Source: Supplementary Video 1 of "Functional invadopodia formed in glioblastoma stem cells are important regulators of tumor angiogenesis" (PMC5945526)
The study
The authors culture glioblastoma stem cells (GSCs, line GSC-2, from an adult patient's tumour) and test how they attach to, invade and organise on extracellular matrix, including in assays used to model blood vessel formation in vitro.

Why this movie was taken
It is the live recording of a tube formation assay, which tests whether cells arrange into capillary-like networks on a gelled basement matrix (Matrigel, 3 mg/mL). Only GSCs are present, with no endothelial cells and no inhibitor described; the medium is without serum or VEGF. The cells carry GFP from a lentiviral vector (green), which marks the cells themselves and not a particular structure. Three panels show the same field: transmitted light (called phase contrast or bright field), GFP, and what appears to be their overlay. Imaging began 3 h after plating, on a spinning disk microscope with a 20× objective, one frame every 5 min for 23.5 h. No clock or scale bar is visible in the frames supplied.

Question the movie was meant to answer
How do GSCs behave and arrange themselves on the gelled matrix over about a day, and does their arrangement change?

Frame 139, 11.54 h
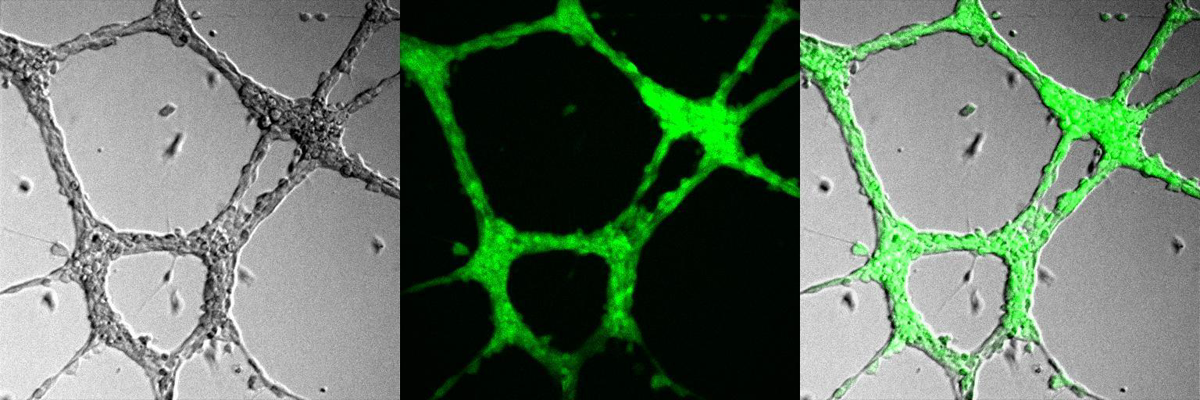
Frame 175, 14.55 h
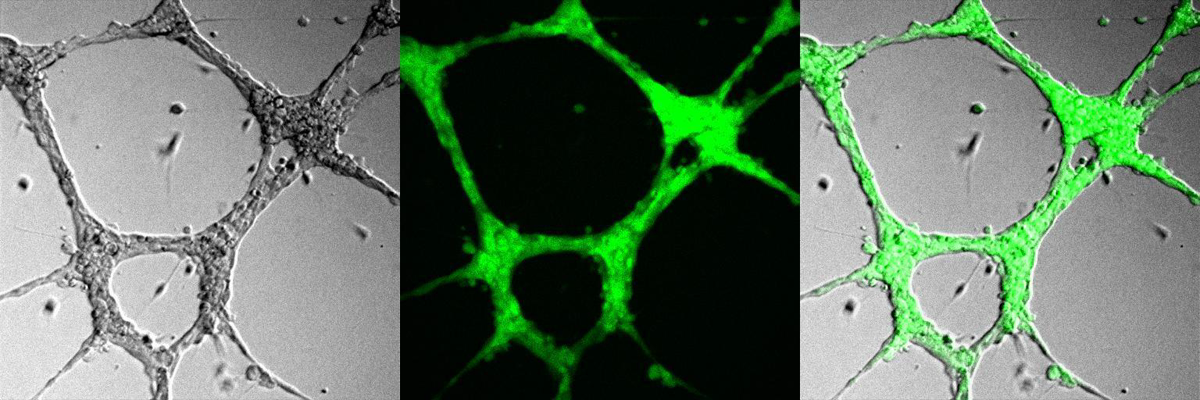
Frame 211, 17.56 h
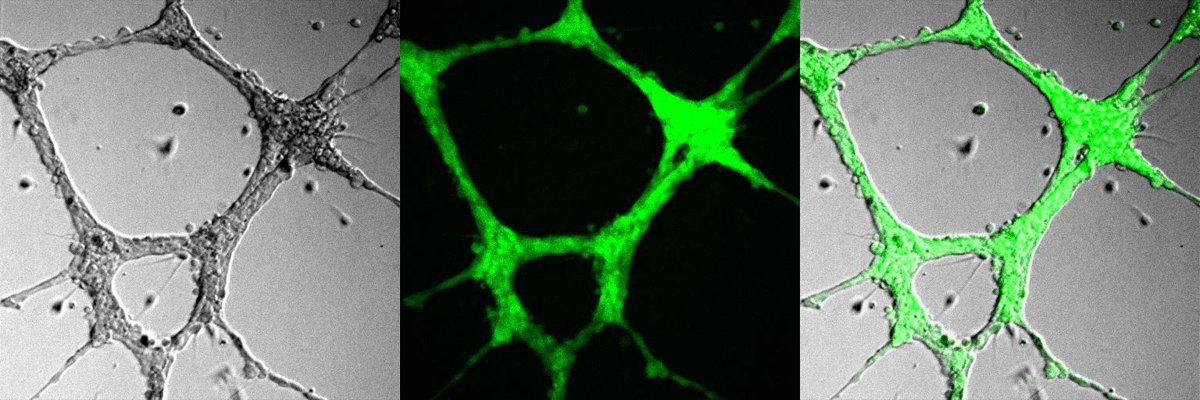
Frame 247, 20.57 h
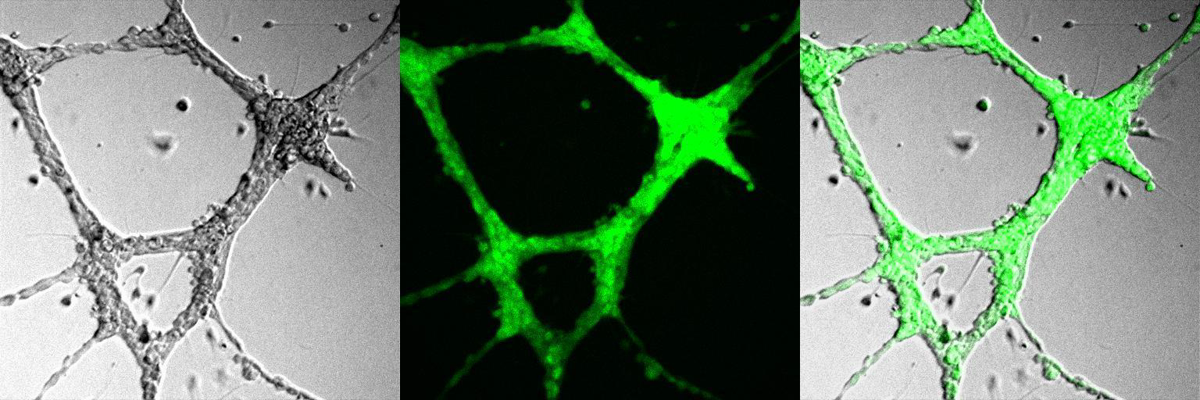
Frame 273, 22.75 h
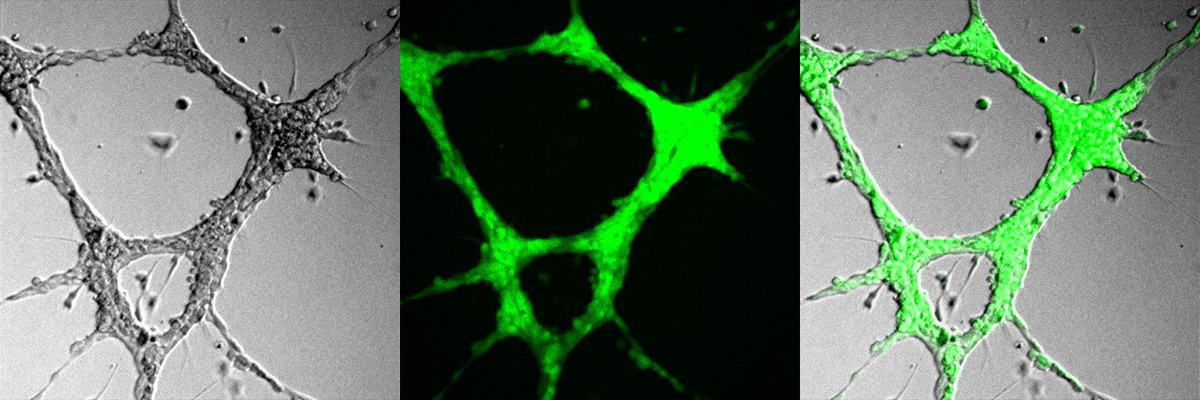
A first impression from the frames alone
A detached, out-of-focus cell travels toward the large node for about 12 h, roughly parallel to the retracting arm. Seen: a small out-of-focus body lies near the arm's distal end at 11.5 h. In sampled frames (14, 16, 17.5, 19.4 and 23.5 h) it sits progressively closer to the node, with no visible cord joining them. From the contact sheets I estimate it covers about a fifth of the field width, well under one cell diameter per hour on average. Its course is near that of the arm that empties and withdraws. The notes do not mention it. Inference: it may be crawling up a gradient from the dense node, following matrix aligned by the arm, or being carried passively in gel that the node is reeling in. The last option would make it a natural tracer of matrix displacement.

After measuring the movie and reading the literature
A stray tumour cell crawls to the network
In this movie one isolated glioblastoma cell, lying out of the focal plane, appears to crawl to the edge of the large cell cluster rather than being dragged there by the gel; the round body seen there in the last frame is probably a different cell that had left the cluster earlier.

Tests that would settle the cause are missing: no beads, no z-stack, no perturbation, and the second movie is another assay. The result concerns one cell.

The first reader saw an out-of-focus body drift toward the large node and asked whether it crawls or is reeled in with the gel. The movement is real. Cell A enters at the right edge near 5.5 h, hovers, then travels 75 px (19% of the field) over frames 139-249 almost straight, rising from about 5 to about 12 px/h. Image jitter is at most 1.5 px, and A is weakly GFP-positive.

It looks like crawling. A thin process appears ahead of the body; the strongest ridge lies within 30 degrees of the motion in 22 of 25 sampled frames, although it is stronger ahead than behind in only 15 of 25, and the detector favours this axis. Three references speak against gel transport as the main cause. Cell B, near the node, moves 5 px away while A moves about 52. A speck shifts about 3 px while A moves about 18. When the arm's last cell snaps back 42 px in an hour, A's hourly displacement is 11.8 px, against 11.9 before and 10.7 after. Evidence the other way: the speck later drifts about 9 px toward the arm while A moves 29, A and tip speeds correlate at 0.51 over one short stretch, and these references may lie at other depths. A minor gel contribution remains possible.

The ending differs from the report. B had come out of the node's edge at frames 144-178. A overlaps it at frames 251-259, and an elongated profile then reaches the node at 261-267. The round body at 23.5 h is probably B; the overlap prevents proof.

Attraction is not shown. Of 7 loners tracked, 1 reaches the large node; B leaves it, G drifts away, and E, F and H approach slightly without arriving. C goes out and returns to its strand. Gradient, matrix guidance, contact with B and chance cannot be separated.

The paper says cells 'migrated toward each other' in the first 3 h and later moved along tubes. A and B are visible but unremarked in Fig 5B; Figs 6-8 and Supp Figs 3-4 show still images only. Directed movement of single cells into networks on Matrigel-based gel is published (PMC9424768). What is left is one clean track of an ordinary behaviour.

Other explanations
1) Carried passively in gel reeled in by the node: about 7% as main cause. For: late speck drift, r = 0.51, different depths of the reference objects. Against: B, the nearly still speck at frames 154-190, and no change of A's rate in the snap-back.
2) Active, but pulled on or guided by a process contact with B or the node: about 25%. For: the process spans much of the gap at frames 200-207. Untested.
3) Active, toward a node gradient or along aligned matrix: about 30% together, inseparable here. Against a strong attractant: only 1 of 7 loners reaches the node; B leaves it (58 to 72 px) and G drifts away (131 to 139); H (137 to 120), E (283 to 273) and F (307 to 293) approach slightly without arriving.
4) Active, persistent, reaching the node by chance: about 30%. One arrival cannot reject this.
5) Drift or tracking error for the whole path: under 2%; remaining about 6% unassigned.
Separately, the reader's final body at 23.5 h is B rather than A: about 80%, by eye from checks.

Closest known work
Nearest opened: PMC9424768 (passages): airway smooth muscle cells on Matrigel plus collagen migrate directionally and assemble networks, tracked, attributed to traction-force communication. Same: single cells moving into a network on gel. Differs: cell type, collagen, populations and perturbations.
PMC10483614 (passages): cancer cell clusters in 3D Matrigel approach one another with protrusions; soluble factors proposed. Differs: clusters, over days, 3D.
PMC6327038 (passages): endothelial networks on Matrigel displace matrix, which is general support for the gel-transport rival. Differs: no isolated arriving cells in the passages read.
PMC5945526 (opened): same movie, general statement only.
PMC7490296 (search abstract only): migrating neurons extend a process, then move the cell body.
Left as new: only the track of one GSC, with its close pass of another loner; no new principle.

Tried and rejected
Automatic speck detection for a gel-flow map gave mostly noise; one speck was followed by template (correlation 0.44-0.88), so the gel test rests on n = 1 speck. The fixed-spot tracker jumped to A after frame 136, so the spot's stability rests on images and the kymograph. A script stopped on seed J; seed I sat on strands early and is not counted. The first process detector was contaminated or pointed backward in several frames and was replaced by a masked, flank-corrected one. Further searches found no closer single-cell result.

